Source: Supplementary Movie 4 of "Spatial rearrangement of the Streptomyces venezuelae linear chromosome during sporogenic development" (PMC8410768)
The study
The authors examine how the linear chromosome of the filamentous bacterium Streptomyces venezuelae is organised while multi-genomic hyphae turn into chains of spores, and what the condensin SMC and the HU-family DNA-binding protein HupS contribute. They combine chromosome contact mapping, DNA-binding assays and live microscopy.

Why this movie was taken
It is one of a set of four comparing wild type, hupS, smc and double mutants. This one is the hupS smc double mutant (strain TM014), grown in a microfluidic chamber at 30 °C and given spent medium for sporulation. HupA-mCherry marks nucleoids (appears red) and FtsZ-YPet marks Z-rings, the cell-division rings (appears green); the blue background appears to be the DIC image of the hyphae. The colours are inferred, not stated. Single panel, one image every 10 min, 51 frames (about 8 h 20 min if all are consecutive); no printed clock. Scale bar 5 µm.

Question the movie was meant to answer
In hyphae lacking both HupS and SMC, how do the nucleoids and Z-rings look and change over time, and where do they lie along the hypha?

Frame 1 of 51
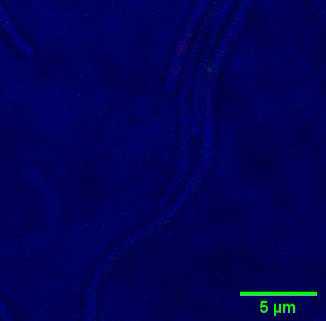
Streptomyces venezuelae grows as long, tip-extending hyphae whose compartments hold many copies of a linear chromosome. When nutrients run short, hyphae committed to sporulation stop growing, and FtsZ assembles into a ladder of regularly spaced Z-rings. In wild type, known from other work, septation is coordinated with chromosome segregation and compaction, so each spore receives one condensed nucleoid. SMC, loaded near the origin with help from ParB, brings the two chromosome arms together, while HupS, a sporulation-associated HU protein, binds and helps compact DNA. This strain lacks both, so the movie tests whether nucleoids still condense and separate, and whether Z-rings still form at regular intervals. The tagged HupA, the other HU homologue, reports where the DNA lies.

At this point the hyphae have not visibly entered sporulation septation. Several lie side by side as continuous filaments, and none carries an FtsZ ladder: FtsZ-YPet gives only a faint speckle along the long curved hypha and one weak focus in the bundle, possibly an isolated ring or a transient assembly. HupA-mCherry is barely detectable except for a few dim patches in a neighbouring hypha, so nucleoid layout cannot yet be judged; the weak signal probably reflects low HupA-mCherry abundance or diffuse DNA, not missing chromosomes.

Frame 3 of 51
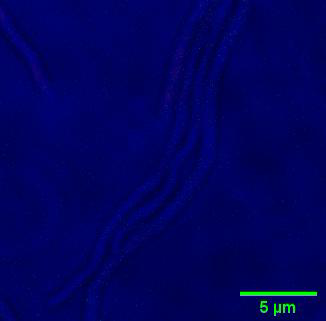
The hyphae are still in vegetative growth: two tips in the bundle push past their neighbours along the long curved hypha, each advancing about 4.5–5 µm per 10 min, and a third hypha nearby also lengthens, more slowly. In Streptomyces, the polar organiser DivIVA directs new wall synthesis to the tip, so the older wall stays in place while the apex advances, as seen here. Losing both HupS and SMC evidently does not prevent rapid tip extension, though only comparison with wild type could show whether it is slowed.

HupA-mCherry remains dim and elongated, but in the outer hypha of the bundle it now reaches further toward the tip, and it appears behind the tip of the separate hypha. Chromosomes are probably following the growing apex; in S. coelicolor, ParA and the tip complex hold the leading chromosome there. The early FtsZ-YPet focus has gone and no ladder has replaced it, so it was transient or noise, and sporulation division has not visibly begun.

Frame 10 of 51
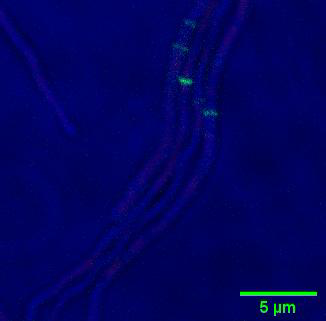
The first Z-rings assemble while hyphae are still growing, so division here accompanies tip extension rather than replacing it. The outer hypha keeps extending at about 1.1 µm per 10 min throughout; only the separate hypha slows from roughly 1 µm per 10 min and stops by about frames 7-8. In the bundle, FtsZ-YPet shows only faint haze at frame 7, then one ring in a neighbouring hypha at frame 8 that stays in place and brightens. Patchy FtsZ at frame 9 is replaced by several bands across the hyphae by frame 10. Short FtsZ filaments are probably coalescing into rings, which can evidently happen without HupS or SMC. One isolated ring per hypha in a growing hypha looks more like vegetative cross-wall formation than the start of a spore ladder; the outer hypha has two bands about 1.7 µm apart, too few to call a ladder.

HupA-mCherry strengthens and, in the outer hypha, forms elongated stretches with clear gaps between them, including one just behind the tip mass. These are probably spread vegetative nucleoids, already separate but not compact.

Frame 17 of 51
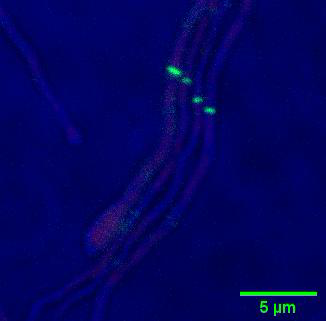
The outer hypha's tip slows from about 1.1 to 0.4 µm per 10 min and swells into a club nearly twice its former width. Wall synthesis has probably spread beyond a tight apical zone; weakened wall or turgor could also contribute. The separate hypha also bulges slightly at its end, but two tips cannot tie this to losing HupS and SMC. HupA-mCherry fills the club. Behind it, the gaps between HupA stretches move tipward at roughly 0.5 µm per 10 min, then grow shallower by frame 17 as the signal rises between them. DNA is probably being carried forward while replication fills the hypha, so the chromosomes run together before sporulation division.

FtsZ-YPet has settled into one main ring per hypha across the bundle. On the outer hypha, an upper band fades, the lower lasts to frame 13 beside a haze, and from frame 14 a ring about 1.5 µm tipward appears and becomes bright, suggesting FtsZ was redistributed. Such single rings look like cross-walls or basal septa. Yet speckled FtsZ now extends along the outer hypha, roughly tripling over frames 11-17, perhaps FtsZ accumulating before a ladder forms.

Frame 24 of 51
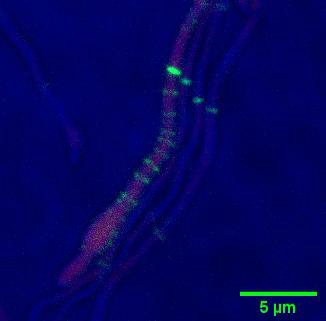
The outer hypha has entered sporulation division: the scattered FtsZ-YPet gathers into a ladder on the tipward side of its bright ring. A lone band at frame 18 does not hold, then several faint bands sharpen from frame 21 onward. They lie roughly 1-1.6 µm apart, so multiple ring assembly survives loss of HupS and SMC, with uneven spacing. Many rings show as paired spots at the hyphal edges, as expected of open, unconstricted rings. The bright ring bounds this ladder, and neighbouring hyphae keep only isolated bands without ladders, supporting the cross-wall or basal-septum reading.

HupA-mCherry brightens in this hypha but stays nearly continuous between rings, and the swollen region has no clear ladder; its diffuse DNA or width may hinder ring placement.

The tip grows out of the club as a narrow extension, advancing about 3 µm, mostly before the ladder sharpens, and HupA-mCherry follows it. In wild type, FtsZ also accumulates before growth ends and rings become clear as it stops [PMC4852455]. The separate hypha also sends a short, narrow outgrowth beyond its bulge.

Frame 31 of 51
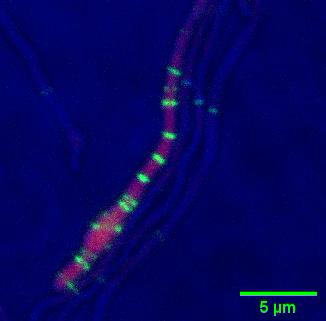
The outer hypha rebuilds its division ladder after discarding much of the first one. The early FtsZ-YPet bands blur into haze around frame 26, then regather and brighten sharply over frames 29-31. Only some sites persist: just tipward of the old bright ring, two bands give way to one main ring between them, and farther along a second pair merges in the same way. FtsZ filaments probably exchange between weak sites until some are stabilised. In wild type, by contrast, rings are reported to keep their positions once clear [PMC4852455]. The main rings now lie about 1.6-2.8 µm apart, widest across the swelling, and a doubled ring sits at its neck. The swelling delayed rather than blocked assembly, since paired foci now mark a wide, open ring there. Meanwhile the older bright ring falls to about half and the neighbouring rings weaken without vanishing; loss of FtsZ to the new ladder, turnover or bleaching could each explain this.

The tip stops advancing by about frame 27, as the ladder consolidates. HupA-mCherry brightens, yet fills the intervals between rings and still spans the swelling's open ring. The Z-rings therefore mature before nucleoids visibly separate; dips at narrow rings could partly reflect FtsZ signal overlay.

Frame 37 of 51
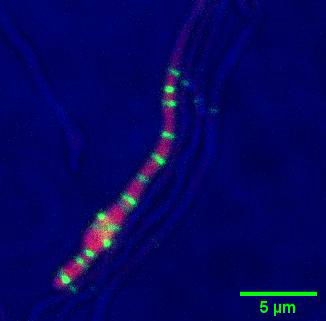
Several of the outer hypha's Z-rings condense, apparently beginning to constrict, while FtsZ still moves between neighbouring sites. The near-tip ring and a late basal ring shrink from about 1-1.2 µm across to 0.5-0.7 µm bright spots by frames 34-36, whereas other rings stay wide. In the swelling, the paired FtsZ-YPet foci draw together by frame 33, then an oblique bar spans the cell and a central focus appears by frame 35 before fading. Bright foci then stand on opposite flanks, one on each side of that band, with haze between them. FtsZ is therefore probably being rearranged there rather than closing a septum, consistent with poor placement in the wide region.

Both necks of the swelling carry doubled rings that resolve unevenly. On the basal side one ring clearly prevails; on the tipward side FtsZ builds at a second site about 0.8 µm away while the first weakens. The narrow-hypha rings now lie about 0.8-2.1 µm apart, implying unequal compartments. Other rings dim, and the old basal ring dims and partly recovers, so dimming alone does not show a finished septum.

HupA-mCherry is brighter and more segmented, with two masses just beginning to separate in the swelling. DNA therefore partitions partially without HupS and SMC, but still fills most intervals rather than forming compact nucleoids.

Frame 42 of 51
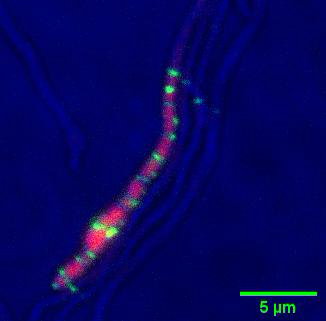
The swollen region gathers its FtsZ at one site between two segregating DNA masses. The flanking FtsZ-YPet foci and the haze between them draw together over frames 38-41, and by frame 42 they form a single pair of strong foci about 1 µm apart, beside the cleft between the two HupA-mCherry masses. Scattered FtsZ filaments have probably been captured into one ring, though its closure cannot be judged.

Along the narrow hypha, several rings dim or reduce to one-sided spots, including the swelling's neck ring and the near-tip ring, while two rings near the ladder's base stay bright. FtsZ disassembly is therefore uneven; septum completion is plausible, but no wall closure is visible.

HupA-mCherry resolves into shorter masses, with gaps persisting as nearby FtsZ fades, so signal overlay is less likely to explain them. Nucleoids can thus separate without HupS and SMC, though they remain unequal, blurred and poorly resolved toward the base.

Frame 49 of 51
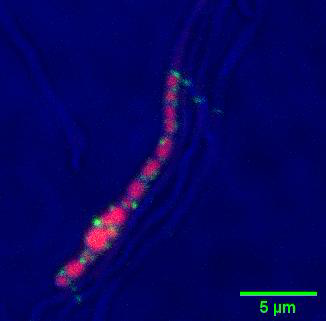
The outer hypha is finishing nucleoid separation as its FtsZ ladder disassembles. HupA-mCherry now forms rounded masses along most of the narrow part and a small terminal mass; toward the base one long mass is still only faintly notched. The gaps deepen while FtsZ-YPet fades or flickers to one-sided spots, so compaction continues without HupS or SMC. HupA, other DNA-binding proteins and septum closure may contribute, but the septa themselves are not visible.

The DNA shares are unequal: the largest masses lie in the swelling, with small, weak patches on either side of it. Each patch sits where a doubled ring stood earlier, so these may be minicompartments cut off between paired septa, or DNA left near them.

In the swelling, FtsZ loses intensity unevenly, leaving a bright focus on one flank and a faint patch opposite. They remain about 1.1 µm apart beside two touching nucleoids, with no progressive narrowing; this division may be delayed or incomplete, perhaps because of the cell's width or persistent DNA.

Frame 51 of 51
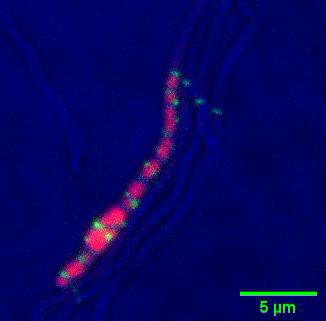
The outer hypha ends the movie with its DNA largely partitioned but its division machinery not fully dismantled. HupA-mCherry masses hardly change over these 20 min: along the narrow part their centres lie roughly 0.9-2.1 µm apart, and one elongated mass near the base remains incompletely separated. The wild-type companion movie instead ends with a chain of nearly equal, evenly spaced nucleoids, so the irregularity fits loss of HupS and SMC, although this is one hypha in each movie and the swelling adds to it.

FtsZ-YPet flickers at residual sites rather than steadily disappearing. In the swelling one focus persists while its partner fades and then brightens again, still about 1.0-1.1 µm away, so FtsZ is probably still exchanging at an open or stalled site. The neighbouring hyphae also keep their single FtsZ bands. No spores visibly round up or separate. In wild type, rounding follows Z-ring loss by about an hour, with wide variation [PMC4852455], so septum closure and spore maturation remain unresolved here rather than shown to fail.

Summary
Streptomyces hyphae extend at their tips; sporulating ones then stop growing, assemble an FtsZ ladder and divide their many chromosomes among compartments. Here, without HupS and SMC, two bundle tips first advanced almost 5 µm per 10 min, while the outer hypha grew at about 1.1. Single Z-rings appeared across the bundle from about 70-90 min, during growth. By 160 min the outer hypha's tip had slowed to 0.4 µm per 10 min and swollen, before growing out narrow again and stopping at about 260 min. Its spread, gapped nucleoids had meanwhile run together.

In that hypha alone, an FtsZ-YPet ladder formed at about 200-230 min. It dissolved partly into haze around 250 min and regathered as bright rings by 300 min, while HupA-mCherry still filled most intervals. From 360 to 410 min, FtsZ was redistributed within the swelling and the DNA split into masses. From 410 to 500 min, most rings dimmed to one-sided spots as the DNA rounded into about twelve unequal masses. Sporulation nucleoids thus separated after ladder assembly. Wall closure and mature spores were not seen.

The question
Largely answered for one hypha. HupA-mCherry is nearly continuous when the ladder forms (frames 24-31), breaks into shorter masses by frame 42 and forms rounded, unequal nucleoids by frames 49-51, about 0.9-2.1 µm apart along the narrow part. The largest lie in the swelling, and one mass near the base stays elongated. Z-rings form at uneven, shifting intervals of about 0.8-2.8 µm (frames 24-37), with doubled rings at both necks of the swelling and a poorly ordered site within it. Rings generally lie between DNA masses, and fade unevenly.

In the companion movies, ring spacing varies by about 10% in the wild-type chain, against 25-35% in the hupS, smc and double mutants. HupA signal per mass varies by about 12% in wild type, roughly 35-45% in the single mutants and nearly 60% here. Even placement and equal partitioning therefore appear to need both proteins, but with one hypha measured per strain, and the swelling included, the mutants cannot be ranked.

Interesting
HupA-mCherry becomes sharply restricted to the compartment beyond the basal ring: the stalk matches it at frame 23, has about 40% of its signal at frame 31 and about 6% at frame 51. The chain also outshines its stalk in the wild-type and hupS movies, so this is probably part of normal sporulation. Its cause is uncertain: compartment-specific HupA synthesis, or loss of DNA or protein from the stalk. A DNA dye, a hupA promoter reporter and photobleaching across the basal ring would separate these.

The swelling holds FtsZ foci about 1.0-1.1 µm apart from frame 42 onward without narrowing. Excess width or persistent DNA could stall division. I am fairly sure that the foci persist, but unsure that division stalls; a membrane dye or fluorescent D-amino acids, in channels of different widths, could test this. A club-shaped tip also appears in the hupS movie, so whether losing HupS promotes swelling is worth counting.

Neighbouring hyphae keep single FtsZ bands for hours without a ladder. Similar bands persist in the wild-type and hupS movies, so they are probably vegetative cross-walls, not failed spore septa. Membrane staining and photobleaching of FtsZ-YPet would show whether they have closed.

